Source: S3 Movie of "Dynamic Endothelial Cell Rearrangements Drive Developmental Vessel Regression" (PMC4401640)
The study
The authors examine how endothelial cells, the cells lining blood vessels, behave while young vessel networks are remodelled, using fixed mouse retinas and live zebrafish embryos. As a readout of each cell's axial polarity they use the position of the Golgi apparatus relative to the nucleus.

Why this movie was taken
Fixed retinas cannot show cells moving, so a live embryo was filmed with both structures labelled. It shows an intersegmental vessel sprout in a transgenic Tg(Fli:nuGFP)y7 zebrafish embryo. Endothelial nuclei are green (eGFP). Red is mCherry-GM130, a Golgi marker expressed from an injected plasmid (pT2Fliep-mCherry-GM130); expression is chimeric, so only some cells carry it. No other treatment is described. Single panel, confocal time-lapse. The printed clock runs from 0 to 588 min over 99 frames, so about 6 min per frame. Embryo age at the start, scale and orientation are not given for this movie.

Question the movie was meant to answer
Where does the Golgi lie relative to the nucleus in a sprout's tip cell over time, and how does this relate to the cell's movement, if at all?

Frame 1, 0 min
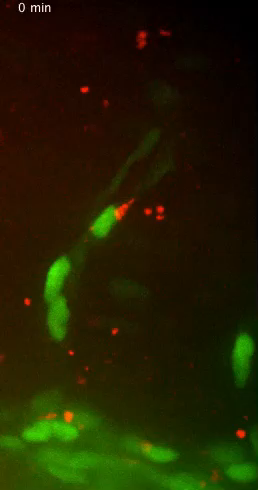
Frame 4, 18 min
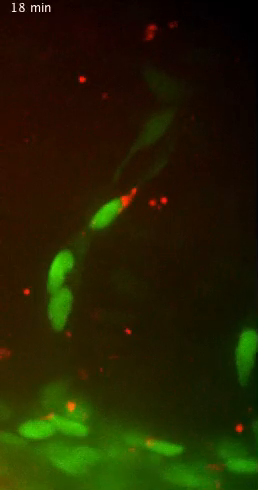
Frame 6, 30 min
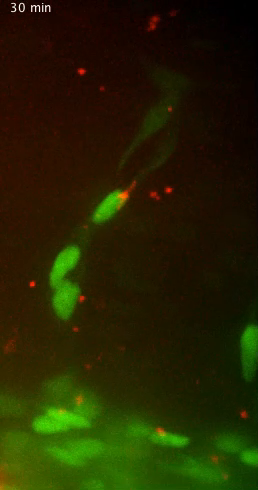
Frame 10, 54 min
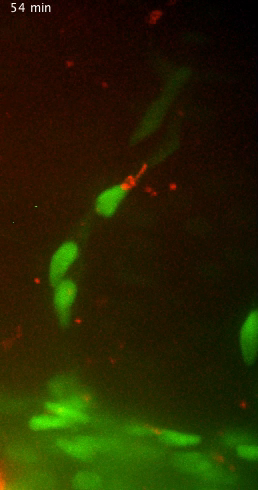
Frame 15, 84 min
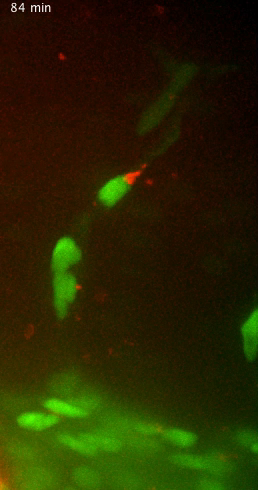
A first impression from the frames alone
The labelled 'tip cell' may be catching up with, overlapping and passing a weakly labelled cell already at the front. Seen: a broad faint body ahead of the bright nucleus changes shape from elongated to triangular to round without clear loss of area, persists beside the nucleus after contact (about 318-342 min), and is uncovered when the nucleus leaves sideways. By 570-588 min it is a broad oval lying across the sprout, roughly along the direction the tip cell took. Known: endothelial cells can exchange leading positions in sprouts. Inference: two cells may share the front and form the lateral arms of a T, so the cell scored as the tip may have started second. Displaced cytoplasm, or another cell at a different depth, remains possible, and continuous identity through the overlap was not seen.

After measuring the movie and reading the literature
Faint second body at a vessel sprout's front
In one movie of one sprout, a faint body about the size of a nucleus sits at the front before the brightly marked cell arrives, and a similar body is there after it moves on; whether it is a second cell of the sprout, a cell of the sprout on the embryo's other side, or a lump of cytoplasm cannot be told.

The tests that would settle who this body belongs to cannot be run on this file: there is no depth series, no cell-border label and no view through the overlap. What follows concerns one body in one sprout.

The first reader saw something real. A separate dim green body lies ahead of the bright nucleus in 49 of 50 frames before contact. It holds a nucleus-like area of about 1,250-1,550 px while changing from spindle to triangle to round. In 18 of 20 early frames row scans separate it from the labelled cell's own process; in frames 19-20 they do not. The nucleus reaches it at frames 51-52 and hides most of it for about three hours. A similar body is visible in 16 of 16 frames from frame 84. That it is the same body is inferred.

In the first 40 minutes, the body trails a thin tail back beside the bright nucleus, and the tail then pulls free. The first reader missed this.

Three readings stay open. A weakly labelled cell of the same sprout, overtaken by the labelled one, fits the separate shape, tail and lateral projections. Against it, the bright nucleus is 6-10 times brighter than its process, while the dim body is only 2.2-2.7 times brighter than its tail, in five of five frames. A faint copy of the bright cell should have an almost invisible tail. Thick cytoplasm of the labelled cell fits that ratio better, but must explain why the labelled process runs around the body and why a discrete body stays behind.

The reading I put first, at about 40%, is a cell at another depth, probably the sprout on the embryo's other side. Two more dim bodies of similar amplitude appear lower down late in the movie. S6 Movie contains dim second vessels at about the same fraction of in-focus brightness, and another paper marks contralateral nuclei in lateral views. Three results count against it: the early tail is sharp, no second stalk row shows at frame 20, and one bright stalk nucleus fades there, so a late dim body may be that nucleus losing focus. The low body-to-tail ratio does not favour it either.

"Passing" is therefore shown only in projection, and the bright nucleus is cut by the frame edge from frame 86.

In the passages and figures I examined, the source paper uses this movie only for the Golgi lying ahead of the nucleus. Tip-cell overtaking is already established. The finding is worth keeping as a caution: the cell shown as the tip may not have been the only, or the first, cell at this sprout's front.

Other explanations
1. A weakly labelled endothelial cell of the same sprout, overtaken by the labelled cell: about 23%.
For: separate from the bright process in 18 of 20 early frames, own tail and lateral projections, sharp early edges, nucleus-like area, a similar body left behind (16 of 16 late frames).
Against: body/tail is 2.2-2.7 but bright nucleus/process is 6.4-10.1 in the same five frames (2-6), so weak expression alone would leave the tail nearly invisible. No nuclear outline resolves in aligned averages.

2. Thick cytoplasm of the labelled cell, a second dorsal branch drawing upward: about 23%.
For: the low body/tail ratio in 5 of 5 frames; tail brightness close to that of the bright cell's process; at frame 1 the tail runs back to the bright nucleus; the dim material deforms and shifts side under the nucleus; no row separates body and process in frames 19-20.
Against: a separate leading process with the Golgi goes around the body; a discrete body remains when the nucleus leaves.

3. Non-endothelial fli1-positive or GFP-loaded cell: about 10%. For: weak nuclear enrichment, freed tail. Against: stays at the dorsal line for hours. No marker to test it.

4. Glare, bleed-through or compression: about 4%. Against: body well separated from the bright nucleus and steady over 49 of 50 frames.

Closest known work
Nearest: PMC4654812 (opened, passages read). It models tip-cell overtaking and reviews Jakobsson et al. and Arima et al., who tracked endothelial cells exchanging the lead in sprouting assays (intervals 3.7 h and about 6-15 h). Same: a follower reaching the front within hours. Differs: tracked cells in assays or models; here one event, second cell unproven. Left as new: at most one possible live zebrafish example with the Golgi of the overtaking cell visible.

PMC11841990 (opened, passages read): zebrafish intersegmental vessels; a legend marks endothelial nuclei on the contralateral side, and tip cells enlarge their cytoplasm. Supports the ordinary readings; not this event.

PMC4961802 (opened, passages read): cells in a sprout overtake each other; models and spheroids.

PMC4720519 (opened, passages read): tip and stalk cells of zebrafish intersegmental vessels with nuclear marker; no overtaking in the passages seen.

PMC10777628 (title and abstract only): review of rearrangement in tip selection.

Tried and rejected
- Not runnable: depth from a z-stack, cell borders from a membrane label, identity through the overlap.
- Edge sharpness as a depth test: early tail sharp, but dim segments in S6 are nearly as sharp as bright ones, so it does not decide.
- Low-expression copy of the bright cell: contradicted by ratios in 5 of 5 frames, whichever side's background is used (1.9-3.0 against 6.4-10.1).
- Nuclear outline in aligned averages: graded bright core only.
- Golgi of the body in red: none found, uninformative.
- Early second stalk row: not seen at frame 20.
- Radial edge widths are inflated for elongated bodies; perpendicular and gradient widths used.
- Whole-frame registration near zero after frame 17 may reflect fixed background and is not proof of no drift.
- Part of a check failed; rerun in a check.

